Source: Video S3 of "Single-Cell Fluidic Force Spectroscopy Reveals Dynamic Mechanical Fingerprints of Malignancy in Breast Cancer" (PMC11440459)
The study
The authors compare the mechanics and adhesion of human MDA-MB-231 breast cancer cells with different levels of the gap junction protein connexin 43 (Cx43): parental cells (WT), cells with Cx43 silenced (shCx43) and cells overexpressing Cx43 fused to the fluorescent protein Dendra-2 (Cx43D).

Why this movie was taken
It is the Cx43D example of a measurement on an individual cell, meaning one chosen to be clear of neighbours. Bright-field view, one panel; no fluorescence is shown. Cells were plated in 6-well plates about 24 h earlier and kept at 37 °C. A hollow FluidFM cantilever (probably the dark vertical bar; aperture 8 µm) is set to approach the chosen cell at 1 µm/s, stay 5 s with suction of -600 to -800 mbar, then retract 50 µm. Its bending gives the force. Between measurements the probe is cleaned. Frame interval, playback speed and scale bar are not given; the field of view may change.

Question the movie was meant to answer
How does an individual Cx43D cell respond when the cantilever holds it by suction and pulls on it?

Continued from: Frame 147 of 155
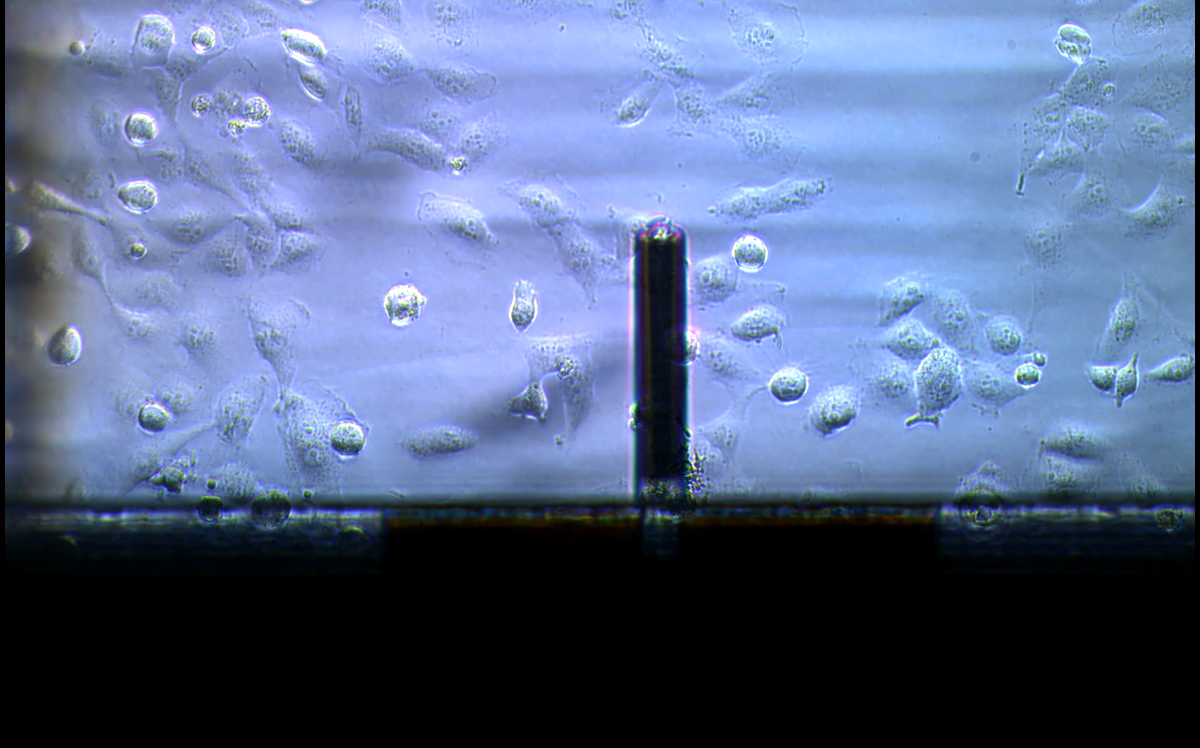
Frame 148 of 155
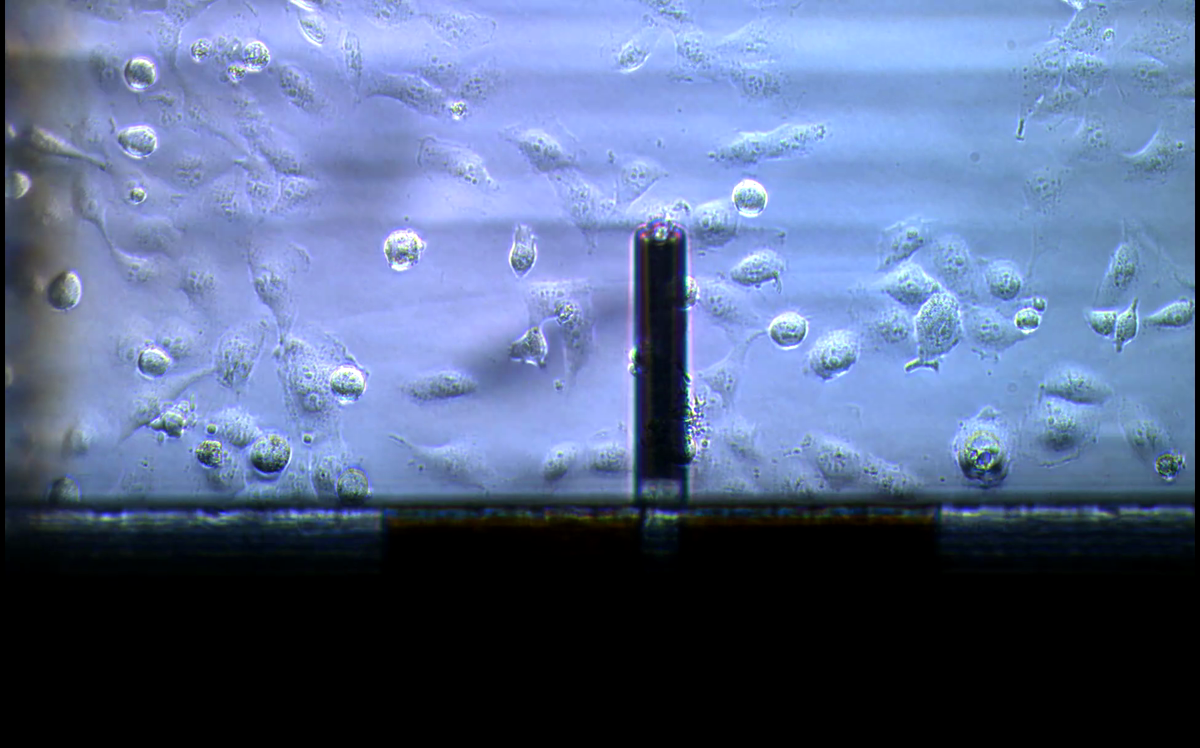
The remaining Cx43D cells are being carried passively again, while the refractile material presumed to belong to the captured cell stays at the probe's aperture. Spread and rounded cells share one large displacement along the shaft, toward and past its free end, and keep their spacing. This is another dish movement, and it supports the earlier reading that the tip material is no longer anchored to the substrate.

Fine, bright curved edges now lie just beyond the tip. They belong to two spread cells still on the dish: a triangular cell, and a granular one with a curled edge, both next to the target in the opening frames and hidden by the shaft since. They reappear in the same arrangement with their margins intact, so neither lifting the target nor the probe passing close above them visibly disturbed the nearest cells on that side. The compact cell's former place beyond them is still empty.

The other neighbours also tolerate the move: a fine process still links two touching cells away from the probe, and the rounded cell beside the shaft stays round. Spread cells emerging from beneath the probe holder are intact. The blebbing cell has left the field, so its fate will stay unresolved.

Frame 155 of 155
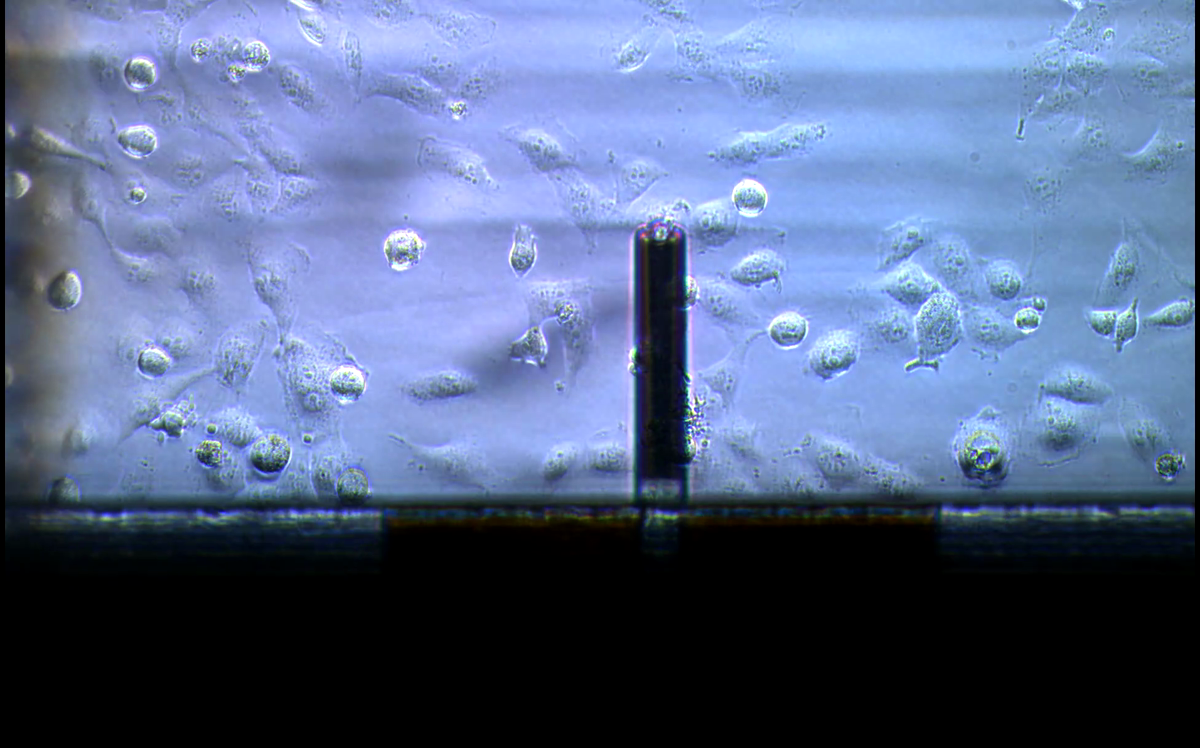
The Cx43D cells did not visibly change once the dish stopped. The bright material at the probe's aperture neither slips, spreads nor detaches, so if it belongs to the captured cell, suction or residual adhesion is still holding it. The two spread cells just beyond the tip also stay fixed. They are on the substrate and are not drawn toward the aperture, although the nearer one overlaps the rim in projection and adds to its brightness.

Spread cells keep their margins and contacts, and the round cell beside the shaft keeps a thin process reaching toward its neighbour, so transport caused no visible delayed retraction.

Overall, the movie supports a single Cx43D cell peeling from the substrate, reeling in a trailing strand and staying on the probe while its neighbours remain attached. Its former place is empty, apart from fine specks. That would mean its adhesions yielded before its body visibly tore. The force required, and any part Cx43 plays through cytoskeleton or adhesions, needs the force curves and comparison with WT and shCx43 cells.

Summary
Adherent Cx43D cells resist lifting through integrin adhesions coupled to actomyosin, while membrane and cortex resist deformation. In frames 1–44 the cells sit undisturbed. Around frames 45–49 the dish carries them intact beneath the probe. Cell spacing identifies the target: a compact, isolated cell that ends up under the aperture with its spiky margin just showing. The probe descends between frames 49 and about 62, then stays put until about frame 88, as expected for the pause under suction. The target's margin does not change during this hold.

The probe retracts from about frame 89 to 114. The margin lets go within the first few frames, material gathers at the tip, and a trailing strand with bead-like remnants is drawn in by about frame 101. After the probe stops, the held material goes on creeping toward the aperture through frame 141. When the dish moves at frame 142 it stays with the probe, and the target's former place is empty except for fine specks. It is still empty in frame 155, where the edges beyond the tip are spread cells on the substrate. Neighbours stay attached and spread. Frame interval is unknown, so no rates can be given.

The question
The movie answers partly. The Cx43D cell very probably peels from the substrate early in the retraction, gathers against the aperture and stays on the probe without its body visibly tearing. Its edge and a trailing strand let go over roughly frames 90–101, so release is progressive and not one snap. Its compact outline in frames 1 and 46, and the empty place in frames 142–155, make detachment likely, although the cantilever hides the base, any stretching beneath it and most of the captured body. Neighbours neither move nor retract, so the load appears confined to one cell. In the WT movie of the same series the processes of the target are likewise drawn in as the probe lifts, so this behaviour is not special to Cx43D. Force, work of adhesion and stiffness cannot be read from the images, nor can any effect of Cx43.

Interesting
1. Bead-like remnants beside the target stay still until it is lifted, then are reeled in with a strand (frames 94–101). They were probably tied to the cell. In other migrating cells retraction fibres carry swellings called migrasomes (PMC9786993), but beads of debris are equally possible. Confidence is fair for the connection and low for the identity. Tetraspanin-4 and integrin labels before the pull would test it, and late steps in the force curve might show such strands failing.

2. A blebbing cell far from the probe inflates one smooth, granule-free bleb over some 75 frames (about 65–141) while an opposite lobe shrinks. Its cleft is the base of that bleb, so division is unlikely; apoptosis or weak cortex–membrane attachment remain. Bleb retraction is thought to need a rebuilt cortex (PMC4632591). Actin, caspase and annexin V markers would decide.

3. The lifted cell was compact, whereas many neighbours are widely spread, so footprint and not only Cx43 could set detachment force. The direction is not obvious: in HeLa cells the smallest, mitotic and early G1, cells had the highest adhesion force per area, and maximum force did not differ significantly between cell-cycle stages (PMC9095720). I am fairly sure of the shape difference but not of its effect. Measuring footprint and labelled paxillin before each pull, then comparing forces at matched area, would test this.

4. One large rounded cell that enters the field late contains a bright ring-like body (frame 155). It could be a vacuole, an engulfed cell or an overlapping one. Confidence is very low. Confocal stacks with membrane, nuclear and lysosomal labels would separate these.

